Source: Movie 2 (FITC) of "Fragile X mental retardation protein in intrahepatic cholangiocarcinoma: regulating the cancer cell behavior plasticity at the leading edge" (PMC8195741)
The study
The authors examine FMRP, a protein best known from neurons and Fragile X syndrome, in human bile duct cancer tissue and cell lines. They ask where it sits in the cells and whether it matters for migration and invasion.

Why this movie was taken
It follows FMRP in living cells, to complement antibody staining of fixed ones. HuCCT cells (human metastatic intrahepatic cholangiocarcinoma line) were transiently transfected to overexpress human FMRP fused to GFP, plated in fibronectin-coated chambers and imaged from 24 h after transfection. Green is the FMRP-GFP signal. Single panel, epifluorescence only; a separate file adds phase contrast. One image every 10 min for 12 h (72 acquisitions stated, 71 frames in this file), played at 4 frames per second. Original magnification 20×; no scale bar or clock seen in the frames supplied. A GFP-only control is in another movie.

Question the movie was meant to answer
How is FMRP-GFP distributed within the living cells, and does its distribution change as the cells change shape or position?

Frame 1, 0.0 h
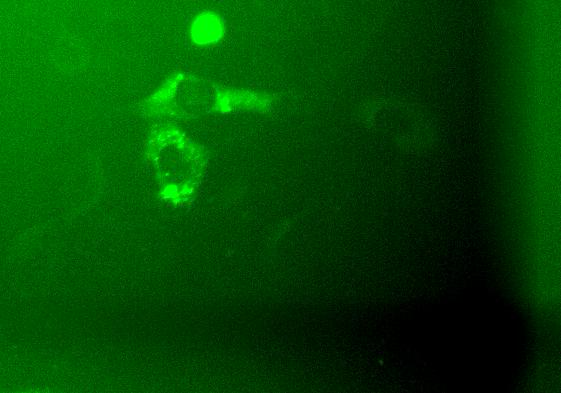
FMRP binds mRNAs and, in neurons, travels with them in ribonucleoprotein granules along microtubules, restraining their translation until they reach sites such as dendrites. A migrating carcinoma cell may use similar machinery to supply its protrusions with locally made cytoskeletal and adhesion proteins. This experiment asks whether FMRP-GFP keeps a fixed place in HuCCT cells or redistributes as they spread and move on fibronectin, which their integrins grip.

One day after transfection, the cells hold FMRP-GFP almost entirely in the cytoplasm, and the nuclei stand out as dark ovals. FMRP carries both nuclear import and export signals, so this fits export and cytoplasmic retention on mRNA and polysomes outweighing import. The elongated cell has fairly smooth signal on both sides of its nucleus, extending into a long, tapering process. Its neighbour is more compact and granular, with puncta around the nucleus and a large bright accumulation at the pole away from the elongated cell. These could be mRNP assemblies, stress granules or overexpression aggregates; cell thickness also adds brightness in epifluorescence. The very bright round cell is probably detached, dying or mitotic, while faint neighbours express little. One frame cannot show which end, if any, is leading.

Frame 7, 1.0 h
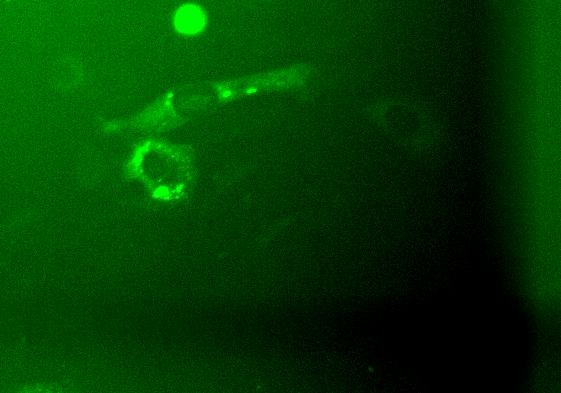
The elongated cell is stretching in opposite directions. Its long process advances while the other end draws out into a narrow tail, probably through actin-driven protrusion and integrin adhesion at both ends. Neither end has clearly won, so this looks more like spreading than directed migration. The cell is not isolated: phase contrast of the same field shows it inside a nearly closed sheet of unlabelled cells, its long process pointing toward an open gap. The nucleus flattens along the same axis, as expected if tension reaches it through the cytoskeleton.

FMRP-GFP fills both extensions, but its diffuse signal dims, plausibly because the cytoplasm is thinner. The bright patch beside the nucleus resolves into two compact bodies, one of which moves outward along the process while the other stays juxtanuclear. That gradual separation is far slower than typical motor-driven runs, so stretching cytoplasm may carry it; intermittent transport is also possible.

The compact neighbour concentrates FMRP-GFP in a lobe on one flank of its nucleus, where its edge bulges. By 0.5 h two unlabelled cells have rounded up against this flank, so the lobe may be cytoplasm thickened by their pressure rather than FMRP-GFP actively gathered there. The large polar accumulation is stable over the hour. Both nuclei remain comparatively depleted of FMRP-GFP.

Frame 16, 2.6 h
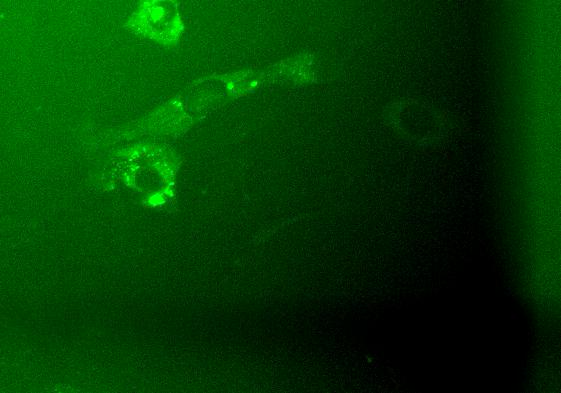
The bright round cell has attached and spread: it stays spherical until about 1.7 h, then within an hour becomes flat and angular, with granular cytoplasmic FMRP-GFP and a large body against a darker nucleus. This rules out a dead cell. It may have been settling late or leaving mitosis, though no sister cell is visible. Its dimming probably reflects flattening rather than lost protein.

The compact cell extends a thin, faint protrusion beside its dense FMRP-GFP lobe, along the flank where the two rounded unlabelled cells still press and are just losing their round shape. The lobe now shows separate puncta, some of which enter the protrusion while the polar accumulation stays put. Fine granules also become visible in the elongated cell over the same period, so flattening or sharper focus may have revealed puncta already there, and a true break-up is not shown. Motor transport or cytoplasmic flow could each carry them outward. At least two pools therefore differ in mobility.

In the elongated cell, the far process fans out and carries fine granules, but hardly advances, while the opposite end broadens. The two compact bodies stop separating, which favours local anchoring or passive carriage over sustained transport.

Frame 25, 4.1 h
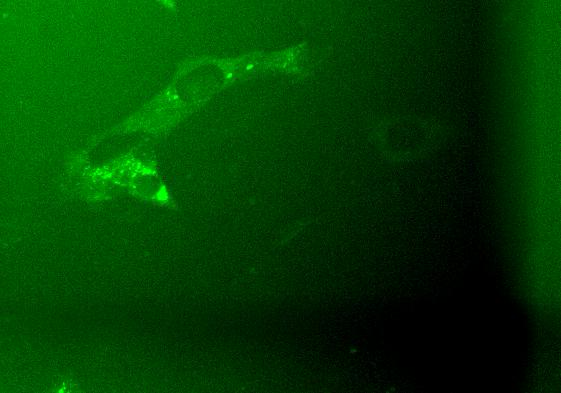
The compact cell is becoming polarized. By about 3.4 h it is triangular, with a broad front beside the elongated cell's tail and a pointed rear, and its nucleus sits rearward. The front advances while nucleus and rear hardly move, so this is front extension before any whole-cell translocation. It happens in a crowd: phase contrast shows the two unlabelled cells losing their round shape and overlapping this front, so they may mould its outline. FMRP-GFP puncta fill the widening front, whereas the large accumulation stays wedged between nucleus and rear tip. Mobile granules therefore follow the shape change and the large body does not, probably because it is too big or too tightly anchored. Whether the puncta supply mRNA to the front or simply enter with the cytoplasm remains open.

The dark oval that opens between the two labelled cells from 3.8 h is an unlabelled cell wedging in, not empty substrate. The elongated cell's far fan narrows and pulls back slightly, its signal ending in a concave edge. In phase the process continues there as a granular swelling that holds little FMRP-GFP, so the bright border is not the end of the process. Its two compact bodies keep their spacing.

The recently spread cell crawls almost entirely out of view within half an hour, confirming it is motile.

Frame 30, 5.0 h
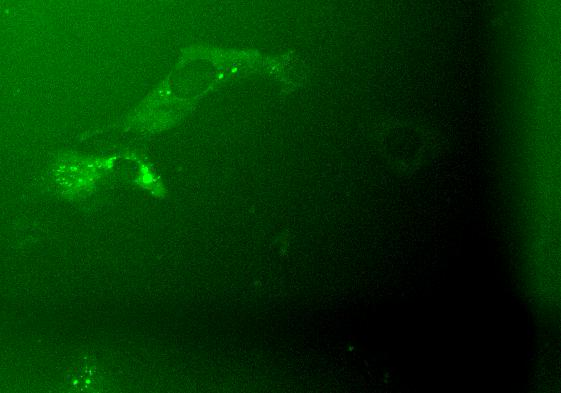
The compact cell goes from extending to moving bodily. The front advances again, and now the nucleus and pointed rear follow, with the nucleus shifting most clearly after 4.5 h; actomyosin contraction releasing rear adhesions probably pulls them forward. A narrow neck joins the front to the cell body, its FMRP-GFP puncta squeezed past one side of the nucleus and spread individually through the front. The neck lies between two unlabelled cells, the wedged one and another on the opposite flank, so the cell may be squeezing through a space they leave.

The large accumulation travels with the nucleus, so it is not fixed to the substrate or rear tip; my earlier "stays put" reflected a stationary nucleus. From 4.6 h puncta surround it and occupy the tail behind, suggesting fragmentation, though flattening could simply expose existing granules.

The elongated cell withdraws its tail to a faint strand along the wedged cell and broadens beside its nucleus. Its fan becomes two prongs clasping the granular swelling at the process end, which rounds up by about 4.5 h and is rimmed by only faint FMRP-GFP; it is probably a cytoplasmic swelling that excludes most of the protein. The two compact bodies draw closer, mostly by 4.6 h, as that region shortens. This reversal further supports passive carriage, without excluding transport.

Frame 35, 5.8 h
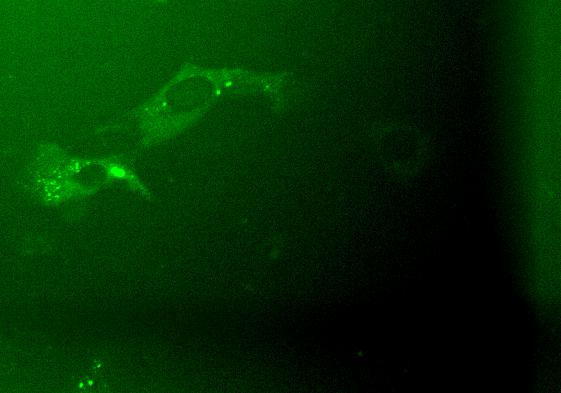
The compact cell keeps migrating, and its nucleus now moves up into the front. The nucleus advances faster after 5.5 h and outpaces the rear tip, so the tail stretches into a thin, tapered strand, probably because rear adhesions release more slowly than the cell body is pulled forward. The neck has filled out by 5.8 h, and cytoplasm encloses the nucleus on both flanks. This is the cell's own crawling: its nucleus travels several times further than the unlabelled cells around it.

FMRP-GFP puncta remain discrete and abundant ahead of the nucleus. Behind it, a large and a smaller body, distinct at 5.1 h, come together into one elongated accumulation that follows the nucleus, while puncta in the tail become sparser. This weakens my earlier fragmentation idea; fusion or simple packing together is possible. Puncta enrichment thus matches the leading side, without showing local translation.

The elongated cell, by contrast, shifts sideways by the same amount and in the same direction as the unlabelled cell beside it, so it is being carried with the sheet rather than crawling. Its outer edge draws in to a pointed corner, probably a lingering adhesion. Its two bodies move with the nucleus at nearly constant spacing, again fitting passive carriage. Both nuclei stay depleted of FMRP-GFP.

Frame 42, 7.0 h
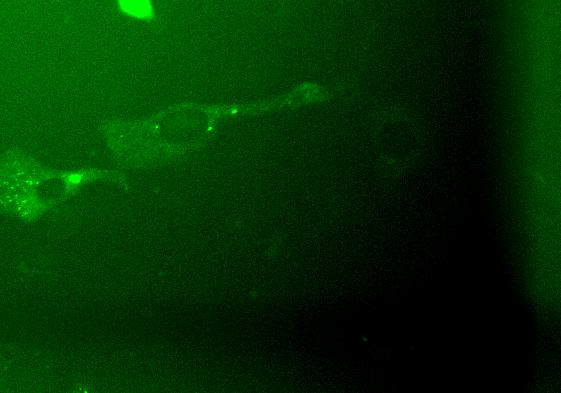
The compact cell keeps crawling, and its nucleus advances fastest after 6.7 h while the rear tip lags. The tail stretches into a thin strand, probably still held by rear adhesions. FMRP-GFP puncta stay plentiful in the front, although its edge is now leaving view. The large accumulation keeps nearly constant spacing behind the nucleus and rounds up, suggesting coupling to the nucleus or surrounding cytoskeleton.

The elongated cell stretches again while its body keeps drifting with the surrounding sheet. It withdraws its faint tail strand by 6.5 h and pushes a broad lamella with a concave edge toward its neighbour. At the other end, the swelling capping the process collapses as the two prongs close into a shaft. Faint FMRP-GFP now extends beyond the bright end into fine branches, which phase contrast shows running between two unlabelled cells into the gap. Polarity remains unsettled. As the cell stretches, its two compact bodies roughly double their spacing from 6.2 h, a second cycle of separation that favours passive carriage. Its nucleus contrasts less, probably because the cytoplasm is thinner, not because FMRP-GFP enters.

A very bright, angular cell appears from about 6.3 h, carried in with the sheet where the earlier bright cell had left. It may be the same cell, contracted again.

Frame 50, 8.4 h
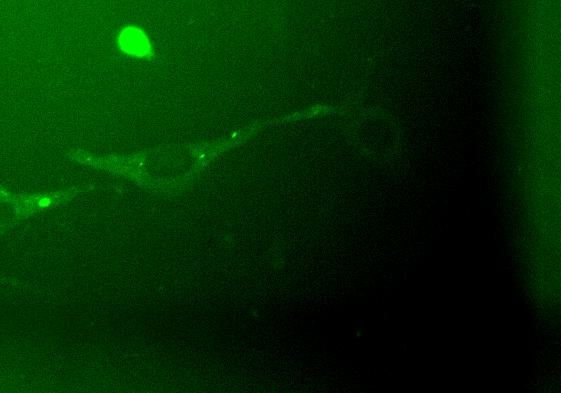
The compact cell releases its trailing end and keeps crawling. Its tail hardly moves until 7.2 h, then retracts by 7.5 h, leaving faint FMRP-GFP specks that stay in place, probably membrane fragments torn off at adhesions. The large accumulation increasingly lags the nucleus after 7.2 h, so my suggestion that it is coupled to the nucleus now looks wrong; loose carriage in the rear cytoplasm fits better.

The elongated cell draws its broad lamella into a narrow arm that extends toward its neighbour, mostly after 7.9 h, while its nucleus and body bow sideways between two stretched ends. The unlabelled cells on either side move with the body, so the sheet is probably carrying it while the far branches stay anchored at the gap. Its compact bodies hold their spacing until about 7.7 h, then separate as the cell lengthens, again matching passive carriage.

A weakly expressing cell at the rim of the gap closes in on the elongated cell's process, whose faint forked branches pass beside it by 8.4 h; the bright swelling nearby is therefore not the process's tip. This cell's dark nucleus and faint cytoplasmic rim show that nuclear depletion of FMRP-GFP also holds at low expression. The very bright cell moves fully into view, still compact, its internal distribution hidden by saturation.

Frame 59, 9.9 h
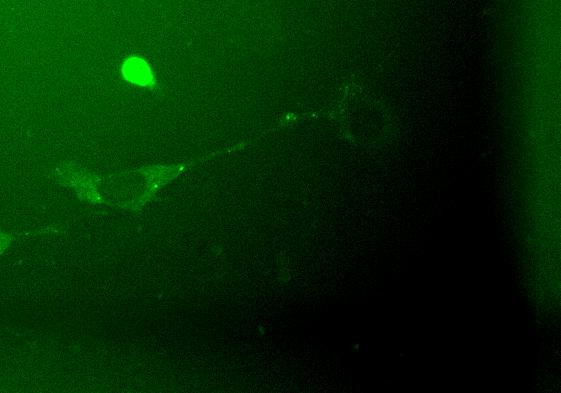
The elongated cell now moves faster than the sheet around it. Its narrow arm toward the neighbour widens into a broad front, mostly by 9.3 h, and its nucleus advances behind it faster than the front edge itself. The unlabelled cells alongside drift the same way but only about half as far, so part of this movement is the cell's own translocation. The opposite process thins into a long strand. A bright swelling on it is drawn toward the cell body, but the strand runs on past this swelling to branches that stay at the gap, so that end trails without letting go. The sideways bow of cytoplasm becomes a pointed flap by 9.3 h and is mostly resorbed by 9.9 h.

FMRP-GFP fills the front and the cytoplasm behind the nucleus, and puncta also line the strand, so they do not mark the leading side alone. From about 9.3 h fine puncta collect beside the weakly expressing cell, where the elongated cell's branches pass; they probably belong to those branches. The two compact bodies separate until about 8.9 h, then draw together as the cytoplasm behind the nucleus shortens, a further cycle that fits passive carriage.

The compact cell leaves view, its large accumulation with it, trailing a punctate tail.

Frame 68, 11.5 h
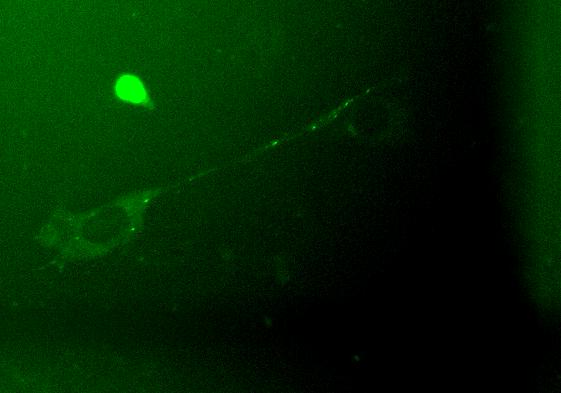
The elongated cell changes direction, partly by its own protrusion and partly with the sheet. Until 10.5 h its front swings a lobe toward the compact cell's retreating tail while the nucleus lags. The front then broadens, and the nucleus moves the same way, mostly between 10.5 and 11.0 h. Over the whole interval the unlabelled cells beside it shift in the same direction by about two thirds as much, so collective movement explains much of the turn. Contact or an adhesive track left by the neighbour might add to it; neither is shown. Cytoplasm flows around both flanks to enclose the nucleus, and by 11.5 h the leading edge has become ragged.

The long strand pulls straight, probably under tension between the body and its far branches. By 11.3 h the fine FMRP-GFP puncta beside the weakly expressing cell have fallen into line with it, which supports their belonging to this cell. In phase contrast, neighbouring cells now close the gap and press along the strand, so they may help straighten it.

FMRP-GFP is diffuse in the spreading front, while its brightest puncta lie at the rear, so puncta are not a leading-edge marker here. The two compact bodies follow the nucleus at roughly steady spacing, and the nucleus stays depleted.

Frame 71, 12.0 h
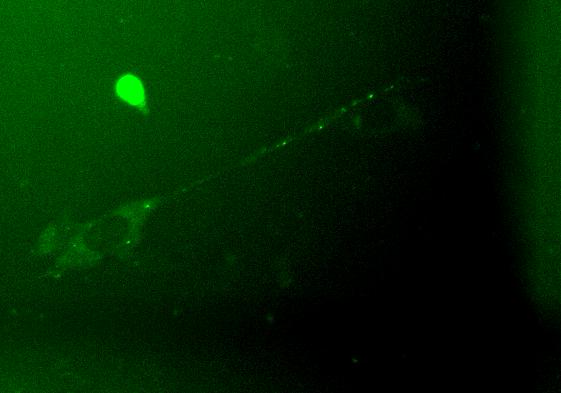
The elongated cell slows and is stretched at both ends again. Its nucleus still creeps forward, while its ragged front splits into a rounded lobe and a broader one beside the nucleus, separated by thin cytoplasm. The cytoplasm along one flank of the nucleus also thins to a notch, perhaps because the lobes pull on separate adhesions while the strand tethers the cell behind. The surrounding sheet slows too, so the loss of speed is not this cell's alone.

FMRP-GFP puncta along the strand shift away from the cell body, the outermost apparently furthest, and faint signal reaches further past the weakly expressing cell. Phase contrast shows the strand's tip advancing between neighbours across the nearly closed gap, so this end is extending again. The weakly expressing cell shifts slightly the same way and may also tug the strand; stretching or outward transport could each move the puncta.

The two compact bodies separate until 11.8 h, the rear one staying near the strand's base, again matching passive carriage in deforming cytoplasm. FMRP-GFP thus remains cytoplasmic to the end, its diffuse and punctate pools redistributing with cell shape without clear nuclear entry; local translation remains untested.

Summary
FMRP binds mRNAs, and its import and export signals let it shuttle between nucleus and cytoplasm [PMC11047961]; in neurons it travels in mRNP granules. In these overexpressing HuCCT cells, FMRP-GFP stays cytoplasmic, as diffuse signal, small puncta and larger bodies. The labelled cells sit in a nearly closed sheet of unlabelled cells beside a gap. A bright round cell spreads by 2.6 h and crawls away. The compact cell polarizes by about 3.4 h between unlabelled neighbours: puncta fill its broad front while a large accumulation stays behind its nucleus. It moves bodily from about 4.5 h, faster than the sheet, frees its tail between 7.2 and 7.5 h, and has largely left view by 9.9 h. The elongated cell first stretches both ways. From about 5 h the sheet carries its body while fine branches hold on at the gap, drawing out a long strand lined with puncta. It outpaces its neighbours between 8.4 and 9.9 h, turns between 10.5 and 11.5 h, and slows by 12.0 h as the strand's tip extends again. Its two compact bodies separate and approach as the cell lengthens and shortens, which fits passive carriage. Actin protrusion, integrin adhesion and actomyosin contraction probably drive these movements, but none is labelled.

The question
The movie answers this partly. FMRP-GFP is cytoplasmic and comparatively depleted from nuclei in every cell where the nucleus can be resolved (0.0, 4.1, 5.8, 9.9 and 12.0 h). GFP alone, in the control movie, fills the nucleus more brightly than the cytoplasm and is mostly smooth, so nuclear depletion comes from FMRP. Its distribution does change with shape and position: puncta occupy the compact cell's front at 4.1 and 5.8 h, and the elongated cell's strand at 9.9 and 12.0 h, while diffuse signal fills its front. Puncta are therefore not a consistent leading-edge marker. The movie cannot separate directed transport from cytoplasm carrying FMRP-GFP along: there is no volume marker within the same cells, frames are 10 min apart, thickness and focus affect how puncta look, and only a few overexpressing cells are followed. Endogenous FMRP and local translation are untested; in liver carcinoma cells FMRP helps bring STAT3 mRNA to protrusions [PMC8110961].

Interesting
First, the large accumulation lags behind small puncta in the compact cell (4.1 to 8.4 h). It could be an aggresome, a stress granule cluster or an overexpression aggregate. I am confident of the different behaviour, not the identity. G3BP1, vimentin and p62 staining, photobleaching recovery, and tagging FMRP at its own locus would help.

Second, discrete puncta line the long strand and shift outward late (9.9 to 12.0 h). They could be mRNPs moving on microtubules or granules carried by stretching. I am fairly sure they belong to the elongated cell, but unsure of the mechanism. Imaging every second with labelled mRNA and microtubules, with and without nocodazole, would separate these.

Third, the elongated cell's body moves largely with the sheet while its branches stay at the gap until it closes (5.0 to 12.0 h). Neighbours may pull it and press on the strand, or it may share their cue; I am confident of the shared movement, not the cause. Membrane and cadherin labelling, plus laser cutting of the strand, would test for tension and contact.

